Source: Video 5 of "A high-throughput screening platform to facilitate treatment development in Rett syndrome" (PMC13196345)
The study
The authors differentiate astrocytes from human stem cells carrying MECP2 mutations that cause Rett syndrome, and from matched wild-type controls. They screen drugs and siRNAs for effects on mitochondrial membrane potential, then test selected candidates in other assays.

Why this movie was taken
It belongs to a set of live recordings of spontaneous cytosolic calcium in cultured astrocytes. The file has no caption. The text assigns Videos 3-7 to mutant astrocytes transfected with siRNA against LRRC17, a gene encoding a secreted protein, as a pool or as one of four single siRNAs; by order this is probably single siRNA #2, but that is not certain. The mutation is R294X in the figure legend but T158M in one sentence. Cells are loaded with the calcium dye Fluo-4, brighter when calcium rises. Single panel in false colour, without a key; presumably blue is low and red is high. The printed clock runs from 00:00 to 04:25, apparently min:s, over 266 frames (about 1 s each; the methods say one frame every 2 s). Scale bar 100 µm.

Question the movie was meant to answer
Do these astrocytes show spontaneous calcium changes, in which cells, how often and how large?

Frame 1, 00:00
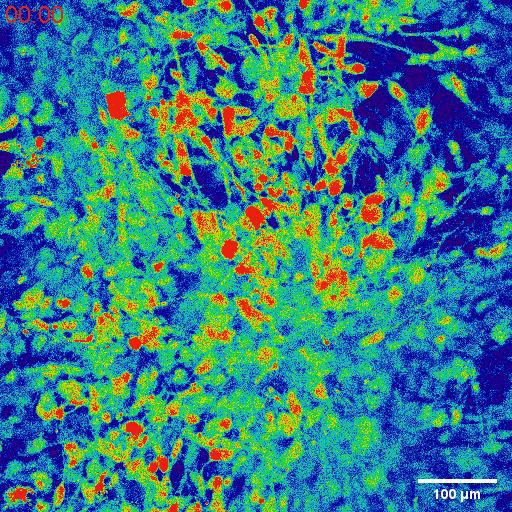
These are human stem-cell-derived astrocytes carrying a Rett-causing MECP2 mutation, probably treated with a single siRNA against LRRC17; which one is uncertain, because the same recording is also supplied as Video 4. In astrocytes generally, transmitters or ATP acting on Gq-coupled receptors produce IP3, which opens IP3 receptors on the ER and releases calcium. SERCA and plasma-membrane pumps then clear it over seconds to tens of seconds, while mitochondria near the release sites take some up, one possible link to the membrane-potential screen. Gap junctions and released ATP can carry a rise to neighbours. The recording asks which cells do this unprompted, how often and how strongly.

At the start, the astrocytes form a crowded, partly overlapping culture. Broad, flat cells make a nearly continuous sheet with moderate Fluo-4 signal, while slender cells send processes across cell-free gaps, most clearly in the upper half. Many compact somata are far brighter than the sheet, some at the top of the display range, so further rises there could be hidden. These cells may be caught in a calcium rise, but thickness, heavier dye loading or, in the roundest ones, stress with failing calcium control would look the same. Fluo-4 is not ratiometric, so one frame cannot separate these; only change over time will reveal active cells.

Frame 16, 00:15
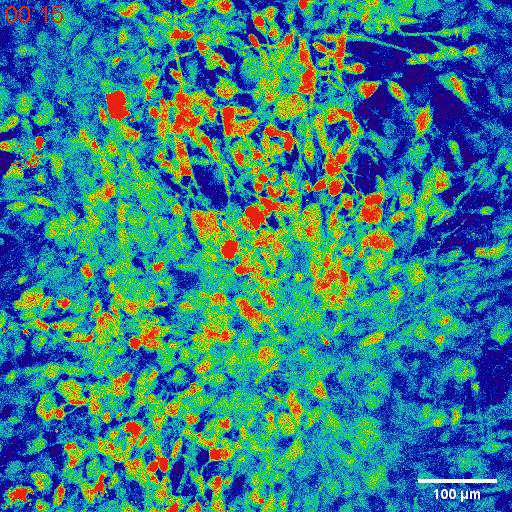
Most of these astrocytes hold their cytosolic calcium nearly steady over the first 15 s, with leak and influx apparently balanced by the pumps, but a few are already changing. A rounded soma at the upper edge of the upper-right gap rises and falls once, peaking near 8 s, while the cells beside it stay level. A small soma left of centre climbs between about 4 and 10 s and stays high, more like continued calcium entry than one brief release. An elongated cell near the left edge, an elongated soma left of centre and a flat cell below the centre lose signal, as if caught clearing earlier rises.

Nearly all the brightest somata, by contrast, keep their signal and shape, so cell thickness, dye loading or sustained calcium fits them better than a shared transient. Display saturation could still hide fluctuations there.

A thin process beside the gap jumps in signal within about a second near 13 s. Its neighbours neither sharpen nor brighten with it, so a local calcium rise fits better than a focus shift; in other astrocytes, fine processes often signal independently of the soma. No wave crosses the sheet.

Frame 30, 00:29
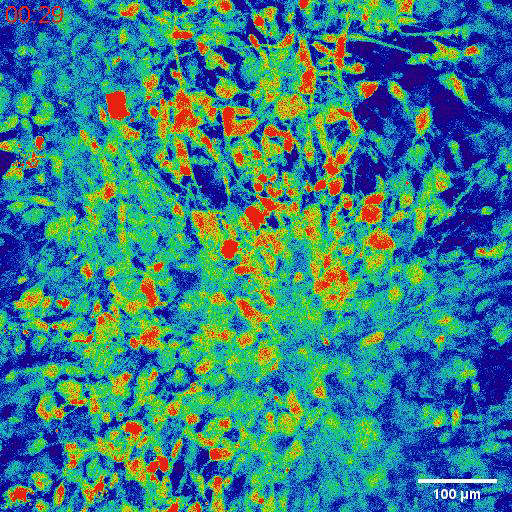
One astrocyte left of centre now fires a steep spontaneous calcium rise, the sharpest in a soma so far. Its elongated soma blends into the moderately bright sheet until about 24 s, then reaches the top of the display range by 27 s and is still high at 29 s. So steep a rise suggests regenerative release, probably IP3 receptors opening on the ER and calcium recruiting more of them, although influx across the plasma membrane could contribute. Saturation makes the visible amplitude only a minimum. Its neighbours do not rise in sequence, so no wave has spread from it so far.

The rounded soma at the upper edge of the gap rises again near 19 s and near 29 s, about 11 s apart like its earlier peak, while adjacent cells stay level. It looks like a fast oscillator, releasing and clearing calcium within each cycle. A branched cell on the far side of the gap also flares near 24 s.

The thin process has faded to its starting level by about 22 s. Its jump followed by a gradual decay is the shape expected of a local calcium transient.

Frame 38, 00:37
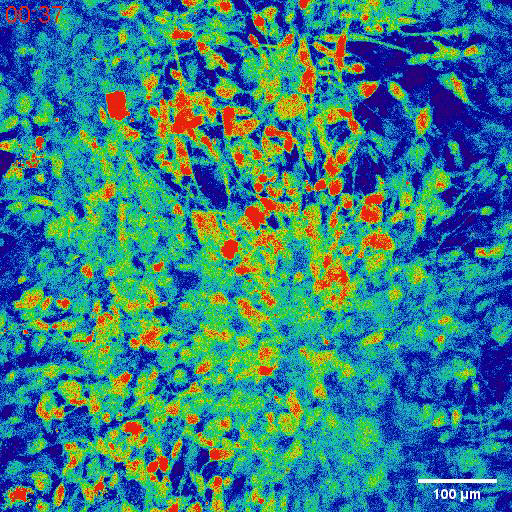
The first active astrocyte, left of centre, has now completed its transient: its soma leaves the top of the display range by about 33 s and nearly blends into the sheet by 37 s. It stayed above half height for about 8 s, so release has shut down, probably as high calcium inhibits the IP3 receptors, while SERCA and plasma-membrane pumps clear the cytosol.

Below the centre, several astrocytes become active within seconds of one another. A soma jumps at 29 to 30 s; a flat, branched cell brightens around 32 s, peaks near 33 s and is fading at 37 s; and a compact soma, about 85 µm from the branched cell, rises from 34 s and saturates by 36 s. A patch beside the branched cell has been climbing more slowly since about 25 s. ATP or gap junctions could link them, but the order does not run outward from one cell, so independent firing is equally plausible.

In the bright group above the centre, a star-shaped structure climbs from about 30 s to the top of the display range and stays there, a more sustained rise. An elongated cell below the central cluster dims slightly.

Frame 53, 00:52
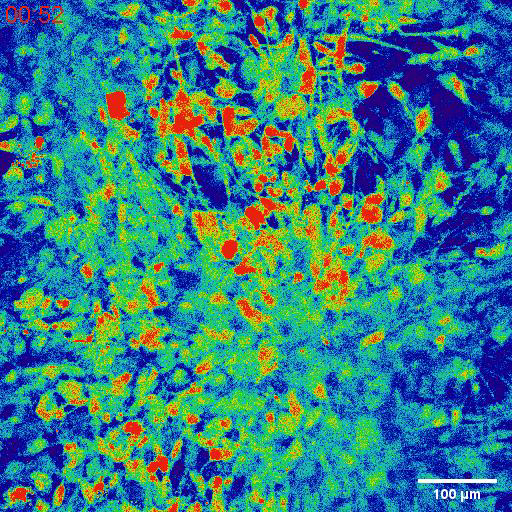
The astrocytes that fired below the centre now clear their calcium, and new rises begin elsewhere. The compact soma leaves saturation over roughly 40 to 45 s and decays slowly, with a width of about 16 s at half height; the flat, branched cell sinks back into the sheet by the mid-40s, after about 10 s. Release has evidently shut off in both while SERCA and plasma-membrane pumps restore low calcium.

The elongated soma left of centre makes a small rise lasting about 3 s near 40 s, then a larger one from 47 s that peaks near 49 s and is fading at 52 s. The larger rise comes about 22 s after its first, so its ER has refilled and its IP3 receptors have recovered enough for another release. An elongated cell near the left edge also brightens at 48 to 50 s, and the rounded soma at the upper edge of the gap peaks again near 42 s.

A small soma below and right of the central cluster rises from about 40 s, more modestly, and stays high. The right arm of the arched cell near the upper-right gap fades further. No wave links these events, which favours cell-autonomous firing.

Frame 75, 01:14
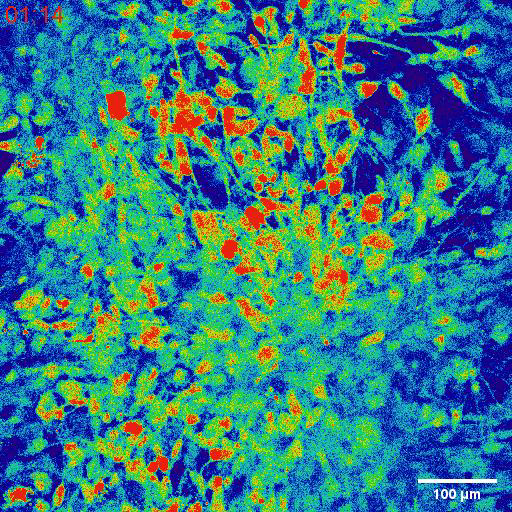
The elongated astrocyte left of centre fires a third clear time: its soma is near sheet level until 69 s, peaks near 71 s and is still raised at 74 s. This comes about 22 s after its second rise, the same gap as before, so repeated filling and emptying of its ER store now looks likely.

Two cells by the upper-right gap also cycle. The rounded soma at its upper edge peaks near 54 and 67 s, keeping its period of roughly 12 s. The right arm of the arched cell, which had been fading, brightens sharply at 54 to 56 s and fades again within seconds. Neighbouring cells do not change with either, so calcium release explains them better than focus.

The small soma below and right of the central cluster is still high about 30 s after it began to rise. Such a plateau probably needs continued calcium entry, perhaps through store-operated channels, or weak repeated release. A broad, flat process at the lower left fades, while the elongated cell below the central cluster stays high.

Most of the brightest somata have stayed high for over a minute, so thickness, dye loading or sustained calcium explains them better than brief transients. No wave appears.

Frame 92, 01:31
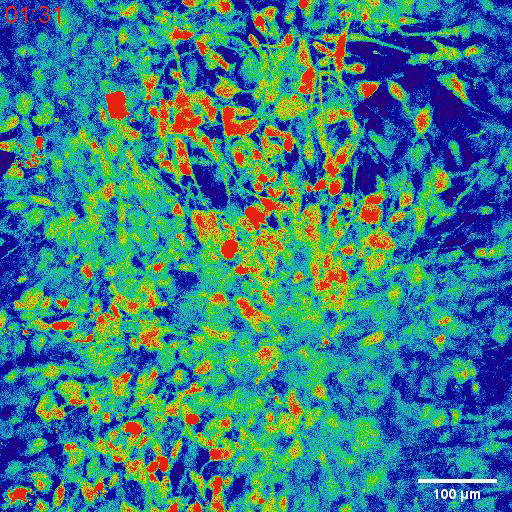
The elongated astrocyte left of centre fires again, so its ER store can refill and release repeatedly. After a smaller bump near 78 s, its soma climbs close to the top of the display range at about 84 s, is fading by 88 s and nears sheet level by 91 s. With clear rises near 27, 49, 71 and 84 s, the last gap is only about 13 s, which suggests chance triggering of IP3 receptors on top of recovery, not a strict clock.

A spindle-shaped cell farther left climbs steadily and stays high at 91 s, and a compact soma in the lower left steps up near 79 s and also stays raised. By contrast, the small soma left of centre that rose in the first seconds now falls back towards the sheet, ending a plateau of about 70 s. No cells between them rise in sequence, so local control remains more likely than a wave.

Beside the upper-right gap, the rounded soma peaks near 76 and 87 s. The arched cell's right arm brightens near 79 s and dims by 90 s, another cycle of release and clearance.

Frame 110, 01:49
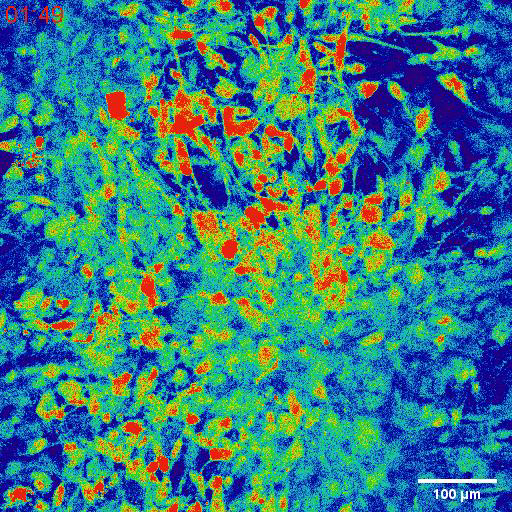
The elongated astrocyte left of centre fires again, strongly. Its soma is at sheet level until about 106 s and reaches the top of the display range by 109 s, about 25 s after its previous rise. Its gaps so far range from about 13 to 25 s, which fits chance triggering after recovery.

The flat, branched cell below the centre fires at about 92 to 93 s and takes until about 104 s to sink back into the sheet. It last fired near 33 s, so it also repeats, but after about 60 s. Such different rates suggest that each cell sets its own, perhaps through IP3 level or store filling. No wave links the two.

Beside the upper-right gap, the rounded soma peaks near 96 and 107 s, the arched cell's right arm rises near 98 s, and two other cells bordering the gap reach high signal at about 106 to 109 s. Their near coincidence would allow ATP or gap-junction signalling, but the rounded soma keeps its own rhythm of about 11 s, so chance overlap is as likely.

The elongated cell below the central cluster begins to dim after about 95 s, while a small soma beside it brightens slightly.

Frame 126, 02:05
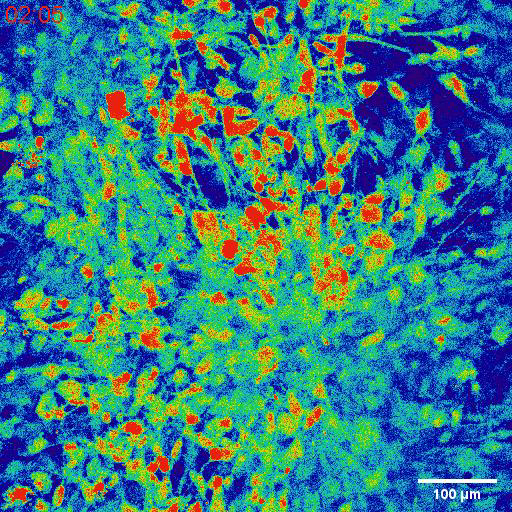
The elongated astrocyte left of centre fires twice in quick succession. It clears most of the calcium from its 109 s rise by about 117 s, then climbs again at 119 to 121 s, nearly to the top of the display range, and is fading at 125 s. A second large release only about 12 s after the first means that its store and IP3 receptors can recover that fast, at least partly. A cell at the upper margin of the gap shows a similar pair, near 108 and 121 s.

Below the centre, another soma rises sharply from about 122 s. It lies roughly 70 µm below the branched cell and 95 µm from the compact soma that fired near 36 s, so it is a different cell, newly active.

The small soma directly below the central cluster and a broader cell beside it gain signal gradually and stay high. Gap-junction coupling or shared ATP could raise both, though independent rises cannot be excluded.

The spindle-shaped cell farther left dims after a plateau of roughly 30 s. No wave crosses the sheet.

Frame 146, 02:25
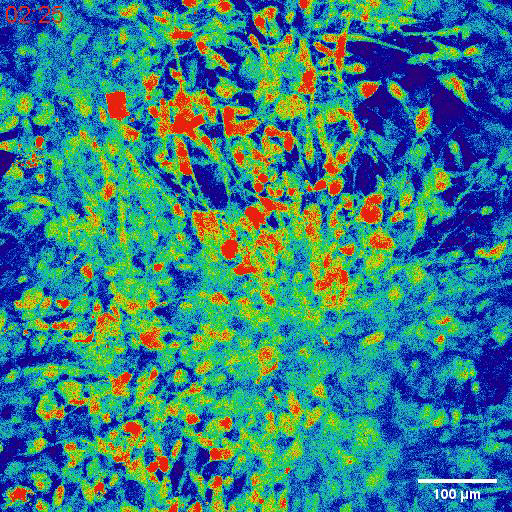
The soma that fired below the branched cell has nearly cleared its calcium: it stays high until about 133 s and is close to the sheet by 145 s. Its width at half height is about 19 s, twice that of the branched cell's transients, so release lasted longer or clearance is slower here. As it peaks, the compact soma that fired near 36 s rises again, gradually and less strongly, to a maximum near 133 s. Signalling between them is possible, but they are about 95 µm apart and the second rise is slow.

The elongated astrocyte left of centre finishes clearing its 121 s rise by about 132 s and then stays quiet. The small soma beside it, which had fallen back, rises again between about 124 and 130 s and stays high, a second plateau.

A spindle-shaped astrocyte at the right edge, below the cell-free gap, climbs from about 127 s and is clearly high by 145 s, far from the other active cells. Its neighbours stay low, so it has not started a wave.

Beside the gap, the rounded soma peaks near 132 s and then pauses, so its regular rhythm has broken.

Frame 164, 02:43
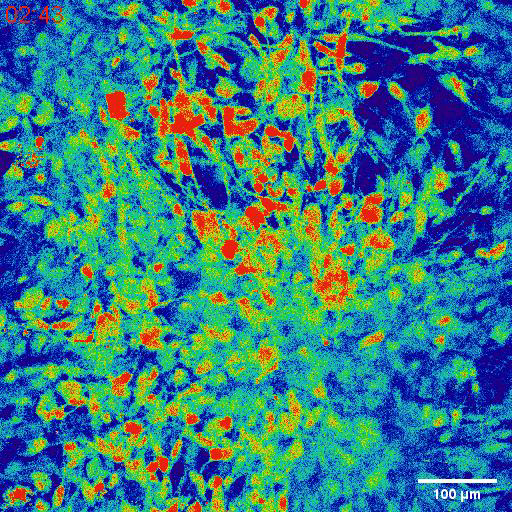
The elongated astrocyte left of centre fires another strong transient. Its soma is still near sheet level at 148 s, reaches the top of the display range by 150 s, then fades to an intermediate level that it still holds at 163 s. The rise follows the previous one by about 28 s and has a width of about 9 s at half height. The residual signal suggests that weak release or entry continues after the main event.

The flat, branched cell below the centre fires at 146 to 147 s and sinks back into the sheet by about 157 s. With rises near 33, 93 and now 147 s, it too is a repeater, with a slower rhythm but similar event length. It peaks about 2 to 3 s before the elongated cell, but they are some 240 µm apart and nothing between them rises in sequence, so their closeness in time is probably coincidence.

The spindle-shaped astrocyte at the right edge stays high, suggesting a plateau with continued calcium entry or release. Beside the upper-right gap, the arched cell's right arm brightens again near 153 s and the rounded soma resumes, more weakly, near 156 s.

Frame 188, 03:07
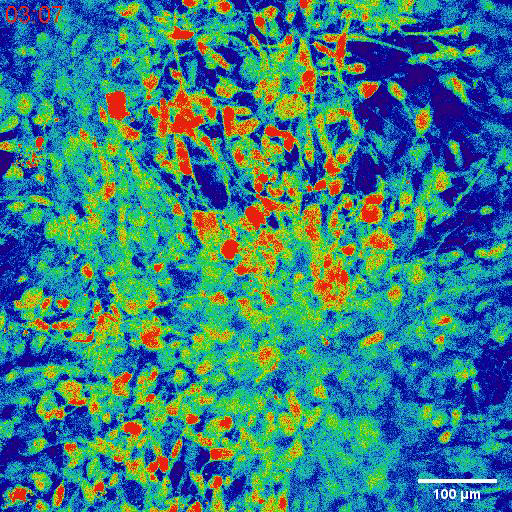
Slow changes dominate this interval, although a few cells keep cycling. The spindle-shaped astrocyte at the right edge stays high until about 170 s and has lost most of its raised signal by 187 s. Its plateau was thus a reversible calcium rise of about 50 s; entry or repeated release has given way to pumping. The elongated cell left of centre shows no new transient, and its residual signal drains to sheet level by about 187 s.

In the bright group above the centre, one arm of a forked structure slips from the top of the display range over the first 10 to 15 s and stays lower, while the adjoining arm stays saturated. The star-shaped structure beside it dims near 176 s but is back by about 185 s. The two differ in course, so they probably control calcium separately.

A small soma at the lower right climbs steadily from about 165 s without decaying, its neighbours unchanged, more like slow entry than regenerative release. An elongated cell near the left edge, the arched arm and the rounded soma by the gap each fire once or more, without a wave.

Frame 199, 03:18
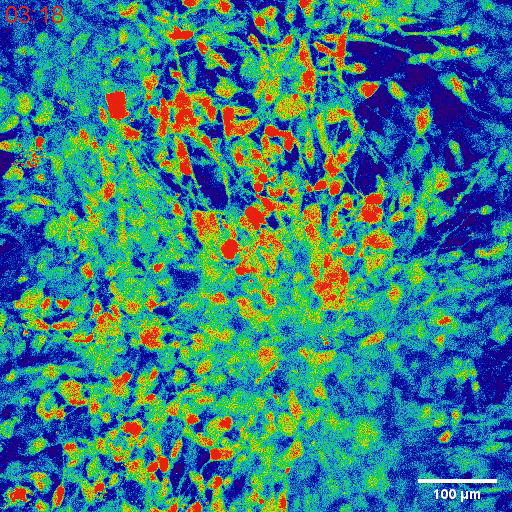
The flat, branched astrocyte below the centre fires a fourth time, strengthening the case that it is a repeater. Its body and short arms are lost in the sheet until about 194 s, stand out by 196 s and remain raised at 198 s. With rises near 33, 93, 147 and now 195 s, it pauses for about 60, 54 and 49 s. Four events cannot establish a trend, but the spacing fits a cell that slowly refills its ER and recovers its IP3 receptors before releasing again. Its neighbours show no sequential rise.

The elongated cell left of centre has been without a new transient for almost 50 s, longer than any of its earlier gaps. The thin process beside the upper-right gap that flared near 13 s does so again near 195 s, again within about a second, so it too can repeat.

In the bright group above the centre, the star-shaped structure loses signal after about 190 s, as clearance outpacing release would produce. The dimmed arm of the nearby forked structure stays low and does not follow it, which argues against one calcium change shared by both.

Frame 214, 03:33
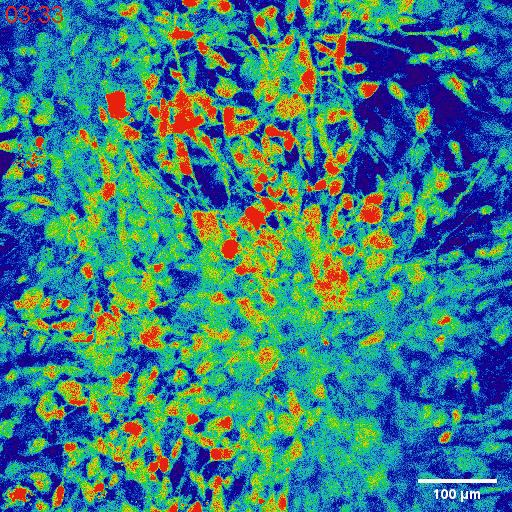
The flat, branched astrocyte below the centre clears its fourth transient: its body and arms are still raised at 201 s, weaker by 204 s and lost in the sheet by about 207 s. That puts its event at roughly 10 s, so release again shuts off quickly and pumping restores low calcium.

In the bright group above the centre, the star-shaped structure reaches its lowest signal near 201 s, then returns to the top of the display range by about 207 s. It had dimmed and recovered in the same way about 25 s earlier, so it probably cycles, with peaks hidden by saturation. The dimmed arm of the forked structure beside it barely changes, so the two still appear separately controlled.

The rounded soma at the upper edge of the gap peaks near 200 s and is rising again by 213 s. The elongated soma left of centre also begins to rise at 213 s. This could be the start of another release after about 60 s of quiet, but only a further rise would show that. No wave crosses the sheet.

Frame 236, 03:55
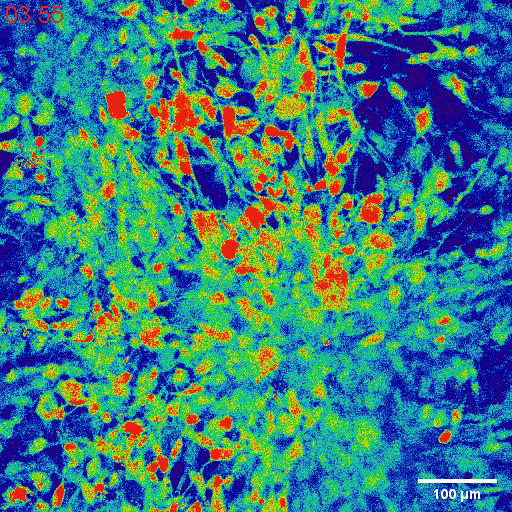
The elongated astrocyte left of centre fires a full transient, so the rise at 213 s was its start. Its soma reaches the top of the display range at about 214 to 215 s, is fading at 220 s and is near sheet level by 224 s. This comes roughly 65 s after its last transient, its longest pause yet. A smaller rise follows at 226 to 228 s, only about 13 s later, so the cell has not simply slowed down; long and short gaps alternate, as chance triggering would produce. No neighbours rise in sequence.

The small soma beside it falls from about 217 s and is back at low signal by 230 s, ending a second plateau of about 90 s. The compact soma below the centre that fired near 36 s rises slowly for a third time from about 228 s. The small soma at the lower right reaches the top of the display range by about 230 s, so its calcium keeps accumulating or its control is failing.

Above the centre, the star-shaped structure dims near 225 s and again by 235 s. The forked arm does not dim in step, so a shared change remains unsupported.

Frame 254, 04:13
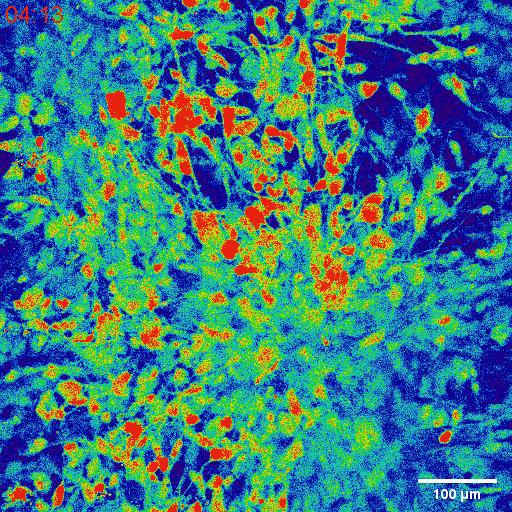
The elongated astrocyte left of centre fires again: its soma climbs from about 243 s, peaks near 245 s and is fading at 253 s. The rise comes about 18 s after its last one, back within the range of its short gaps, so the long silence before 213 s was not a lasting change. The flat, branched cell shows no fifth release about 58 s after its last, still within its range of intervals.

Other cells keep their own pace. A soma near the left edge climbs slowly from about 235 s to a maximum near 249 s, too gradual for the regenerative releases seen elsewhere. The star-shaped structure returns to the top of the display range by about 245 s, another cycle of dimming and recovery. The rounded soma by the gap peaks near 244 s, and the arched cell's right arm brightens near 238 s and dims again.

The small soma directly below the central cluster and the one at the lower right stay high, consistent with continued entry. A broader soma below the centre and another to the right of the central cluster lose signal, probably as clearance exceeds release and entry. No wave crosses the sheet.

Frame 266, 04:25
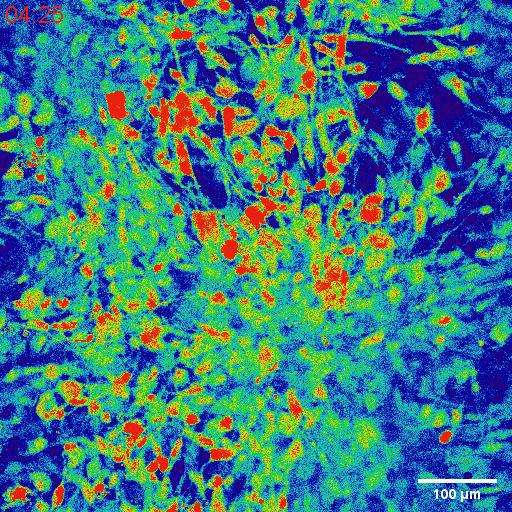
The flat, branched astrocyte below the centre fires a fifth time just before the recording ends: its body and arms stand out from 258 to 259 s and are only about half cleared at 265 s. That is about 63 s after its fourth release, so the earlier shortening of its pauses was not a lasting trend. The elongated cell left of centre shows no new transient in these 12 s.

The rounded soma at the upper edge of the gap peaks near 254 s and is rising again at the end, and the arched cell's right arm brightens near 260 s, so both are still cycling. A thin process near the centre flares at about 264 s. The small soma directly below the central cluster loses part of its signal, as pumping exceeds entry or release, while the blocky cell just above it gains slightly.

Overall, these astrocytes are spontaneously active, but abrupt rises are visible in only a minority, roughly 5 to 9% of soma-sized regions: a few fire repeatedly at very different rates, others drift or plateau, and no wave appears. Saturated cells could hide more activity and true amplitudes are unknown; without controls the LRRC17 effect cannot be judged.

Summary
These human astrocytes carry a Rett-causing MECP2 mutation and were probably treated with one LRRC17 siRNA, though the same recording is also supplied as Video 4. In astrocytes generally, IP3 receptors release ER calcium, while pumps clear it and refill the store. Here, most cells held a nearly steady Fluo-4 signal, and a minority fired on a changing background.

A rounded soma at the upper edge of the upper-right gap oscillated about every 11 s for two minutes, then less regularly, with some 20 peaks in all. One elongated astrocyte left of centre fired about ten times, near 27, 49, 71, 84, 109, 121, 150, 215, 227 and 245 s, plus smaller bumps. The right arm of an arched cell by the gap brightened repeatedly, mostly 15 to 35 s apart. A flat, branched astrocyte below the centre fired near 33, 93, 147, 195 and 259 s. These rises lasted mostly 5 to 10 s at half height, as expected when release stops and pumping continues.

Other somata fired once or slowly, for 13 to 20 s, or held plateaus: a small soma left of centre was high from about 10 to 75 s and 130 to 217 s, and a spindle-shaped cell at the right edge from about 130 to 180 s. No wave crossed the sheet.

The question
The movie answers this partly. Spontaneous changes are clear: a soma below the branched cell is high at 02:05 but not at 00:52 or 03:18, and the branched cell stands out at 03:18 but not at 02:05. The elongated cell is high at 00:52 and low at 03:18. Abrupt rises occur in roughly 5 to 9% of soma-sized regions, a minimum because nearly a fifth of regions are mostly saturated. Rates differ widely: about 4 to 5 per minute in the gap-edge soma, 2 in the elongated cell and 1 in the branched one. In another study of human R294X astrocytes, 30% of mutant and 18% of wild-type cells were active, at 0.74 and 0.41 events per minute (PMC5902163), but the counting differs.

Amplitude is not answered, because peaks saturate and no baseline or colour key is given. If frames were really 2 s apart, all times double. Without matched controls, neither the mutation nor the siRNA can be credited. All frames of the file are identical to those of Video 4, so the specific siRNA is uncertain, and the two files cannot count as separate recordings.

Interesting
The repeaters differ in regularity. The gap-edge soma (9 to 13 s for most of its first two minutes) and the branched cell (about 49 to 63 s) are fairly even, while the elongated cell's gaps run from 12 to 65 s. In other cultured astrocytes, spontaneous spike sequences are random, with variability growing with the mean interval (PMC2917103). The elongated cell fits that; the slow but even branched cell does not obviously, perhaps because store refilling paces it. Confidence is low with only four gaps. Longer recordings with an ER calcium sensor, SERCA inhibition and low-light controls would test this.

A small soma at the lower right climbs from about 165 s, reaches the top of the display range by about 230 s and stays there (03:18, 04:25). Continued calcium entry, or failing calcium control in a stressed cell, could explain it. The rise is certain, its cause is not. In other Rett astrocytes, store-operated entry is raised and resting calcium is higher in mouse cells (PMC5902163). Removing external calcium, with a viability dye, would separate these.

Even saturating transients recruited no sequence of neighbours. Several cells below the centre fired within seconds of each other near 29 to 36 s, but the branched cell's later transients were not followed by the same partners. Coupling may be weak, or each rise too small to spread. I am moderately confident, since saturated neighbours could hide responses. Stimulating one cell, with gap-junction or purinergic blockers and wild-type controls, would test it.

